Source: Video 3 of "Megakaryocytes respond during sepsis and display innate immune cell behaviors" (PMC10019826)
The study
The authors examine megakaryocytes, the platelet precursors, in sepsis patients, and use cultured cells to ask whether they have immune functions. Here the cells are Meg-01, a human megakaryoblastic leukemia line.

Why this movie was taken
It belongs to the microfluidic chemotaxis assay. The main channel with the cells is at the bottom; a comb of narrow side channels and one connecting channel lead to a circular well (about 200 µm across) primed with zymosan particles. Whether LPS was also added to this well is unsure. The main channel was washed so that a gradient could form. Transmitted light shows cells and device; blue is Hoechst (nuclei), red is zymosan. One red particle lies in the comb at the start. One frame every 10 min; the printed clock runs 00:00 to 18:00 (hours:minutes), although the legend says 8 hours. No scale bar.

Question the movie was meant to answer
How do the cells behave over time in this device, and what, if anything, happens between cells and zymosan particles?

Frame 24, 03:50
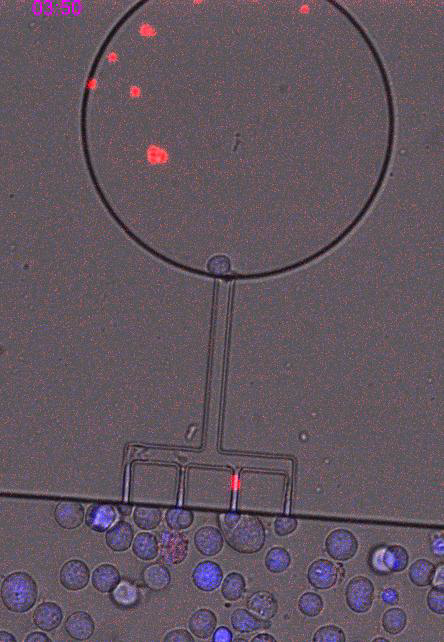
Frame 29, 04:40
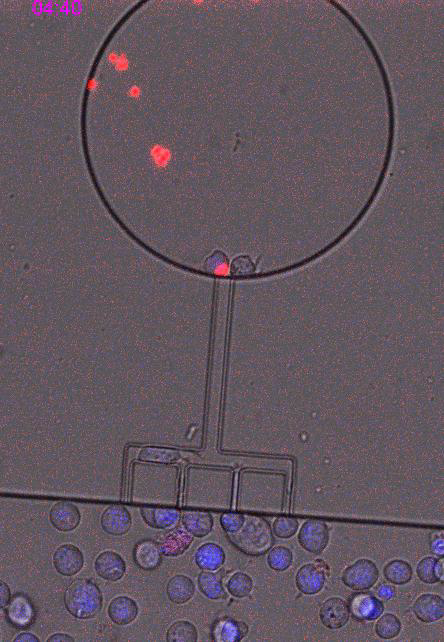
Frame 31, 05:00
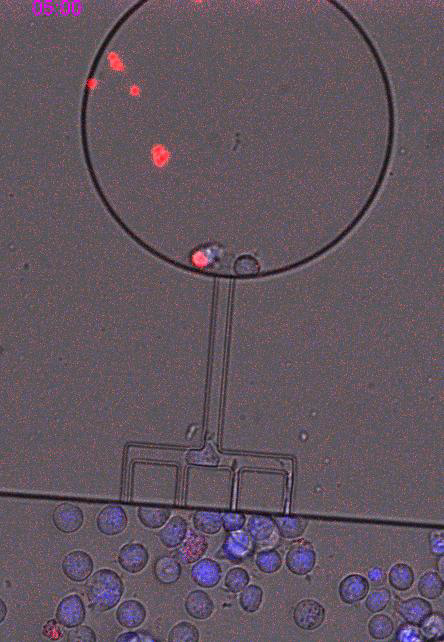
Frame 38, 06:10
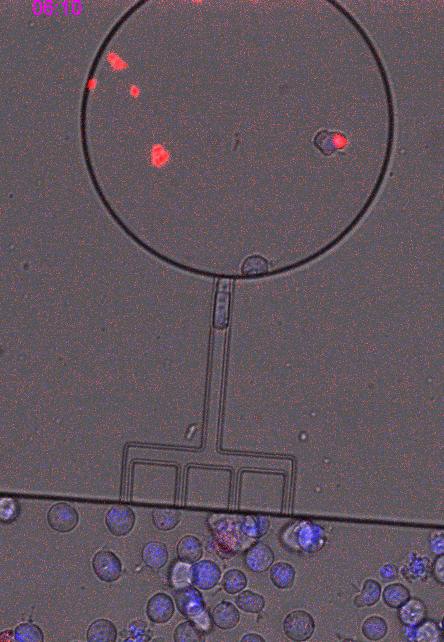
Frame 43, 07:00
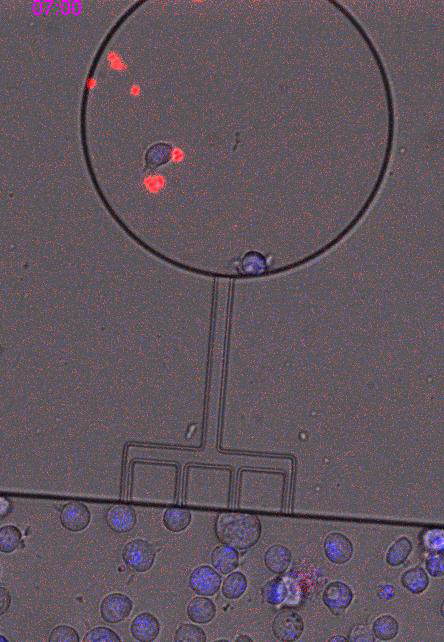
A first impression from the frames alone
Apparent enclosure of zymosan for about 1.5 h, then re-emergence from an intact, mobile cell beside a small transient rounded body. Seen: the particle lies within the cell outline in most frames from 04:50 to 06:20 and fills one lobe at 06:10. By 06:30 it protrudes next to a rounded body about 5-7 µm wide, which is gone by 06:50. By 07:00 the particle sits outside the cell, which keeps crawling. Known: professional phagocytes normally retain zymosan; non-lytic expulsion has been reported as occasional for live Candida in macrophages. Inference: a phagosome reopened, or a cup never sealed and relaxed, perhaps with a bleb or some cytoplasm shed. Non-lytic release of an inert particle by a megakaryocytic cell would be unusual. Simple overlap in depth is the main competing reading.

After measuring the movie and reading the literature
Platelet-precursor cell appears to enclose, then expose, a particle
One human megakaryocyte-line cell held a yeast-wall (zymosan) particle inside its flat outline for about two hours, then carried it on its outside without bursting, but the images cannot show whether the particle was ever sealed inside.

Whether the particle was ever sealed inside the cell cannot be tested here: there are no optical sections, no outside-only label and no phagosome marker. What follows is one event, one particle and one cell.

Megakaryocytes are not standard phagocytes, so the fate of this zymosan particle deserves a check. The cell meets it in the narrow comb and squeezes past it; by 04:10 cell body lies on both sides. In the well the particle occupies one end of the cell, whose dark edge follows the particle's far side: 80-100% of that side is bordered in seven measured frames, four of them clear of the wall. At 06:20 the lobe looks closed. At 06:30 the bordered share is 8% and the particle's dark specks are exposed, beside a small body that is round and 5-6 µm wide at 06:40 and not found at 06:50. The cell does not burst. It can be followed, particle outside, to about 09:10; after that other cells touch it, though the particle stays with a cell until about 11:10. So the first reader saw a real change. The apparent enclosure is nearer two hours than one and a half, and emergence was not parting.

Some measurements speak against enclosure. After release, one frame (f58) scores 68% on the same test; free particles reach 62%; outline coverage fails at f29 and f31 and is high at f58 and f61. The red area falls at emergence, so focus or height may have changed. In Video_5 a defocused cell covers a zymosan cluster for one frame and leaves it free. Overlap in depth is therefore a real rival, at about one in four. The length of the run and the conforming edge count against it.

I favour an unsealed cup or pocket that opened while the particle stayed bound, at about one half. A sealed phagosome that reopened is about one in five. The small body proves little, since a similar knob sits on a cell away from zymosan.

Of 12 contact runs in three zymosan movies, this is the only one with sustained enclosure; Video_1 and Video_5 give none, from six short runs.

The paper says cells carry zymosan 'within them', but I found no mention of re-emergence in the passages and figures read. The nearest known case I opened is neutrophils passing through megakaryocytes; live Candida leaving macrophages is similar. An inert particle let go by a megakaryocytic cell would be new, if sealing were shown. The safe lesson is narrower: in this cell, 'within' in a flat image did not mean lasting internalisation.

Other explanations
(a) Overlap in depth, particle on the top or bottom face and then sliding to the edge: about 0.25. FOR: Video_5 f88, where a defocused cell covers a cluster that is free one frame later; f58 and f61 scores after release; red-area change at f40. AGAINST: the clear mimics are brief, whereas this run spans 14 frames (f26-39) with a conforming edge. The 10.5 µm channel height limits stacking at f26-28 only; I have no height for the well.
(b) Sealed phagosome that reopened, true non-lytic release: about 0.20. FOR: smooth closed lobe at f39, specks hidden, cell on both sides at f26. AGAINST: no marker; continued attachment; no phagocytosis of bacterial particles by this line in the paper (zymosan was not tested in the passages I read).
(c) Pinching off of a lobe: about 0.05. FOR: rounded body beside the particle. AGAINST: the particle stays with the cell and the body is not seen again.
Small body: bleb or retracting lobe is likeliest. A similar knob persists on a cell not touching zymosan in Video_5 f94-105, so it is not specific to release. Reabsorbed or shed: unknown.
Drift and red bleaching are excluded.

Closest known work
Nearest: PMC6494422 (opened, passages), megakaryocyte emperipolesis: neutrophils enter and exit megakaryocytes intact in minutes to over an hour, one staying attached after exit. Same: lineage, enclosure, release. Differs: live guest that enters actively.
PMC3430864 (opened, passages): live C. albicans expelled from J774.1 macrophages, <1%, about 40 min. Differs: live hyphal fungus, professional phagocyte.
PMC2796722 (opened, passages): Dictyostelium exocytoses yeast remains, prematurely when confined. Differs: amoeba.
PMC3694118 (opened, passages): zymosan taken from loaded monocytes by other leukocytes. Differs: needs a second cell.
PMC9374440 and PMC12653910 (opened, passages): some megakaryocytes phagocytose; no release found there.
PMC7480536 (abstract only): dendritic cells expel bacteria.
Left as new, if sealing were shown: an inert particle released by a megakaryocytic cell.

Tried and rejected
Filled-outline coverage: same direction, but fails at f29, f31 and is high at f58, f61; the rim measure was preferred. Red area as an enclosure marker: varies with focus, inconclusive. Search for the body at f42-43: not found. Sustained enclosure elsewhere: none in frames viewed. Miscentred crops in a check (f67, f70, f80) not used.

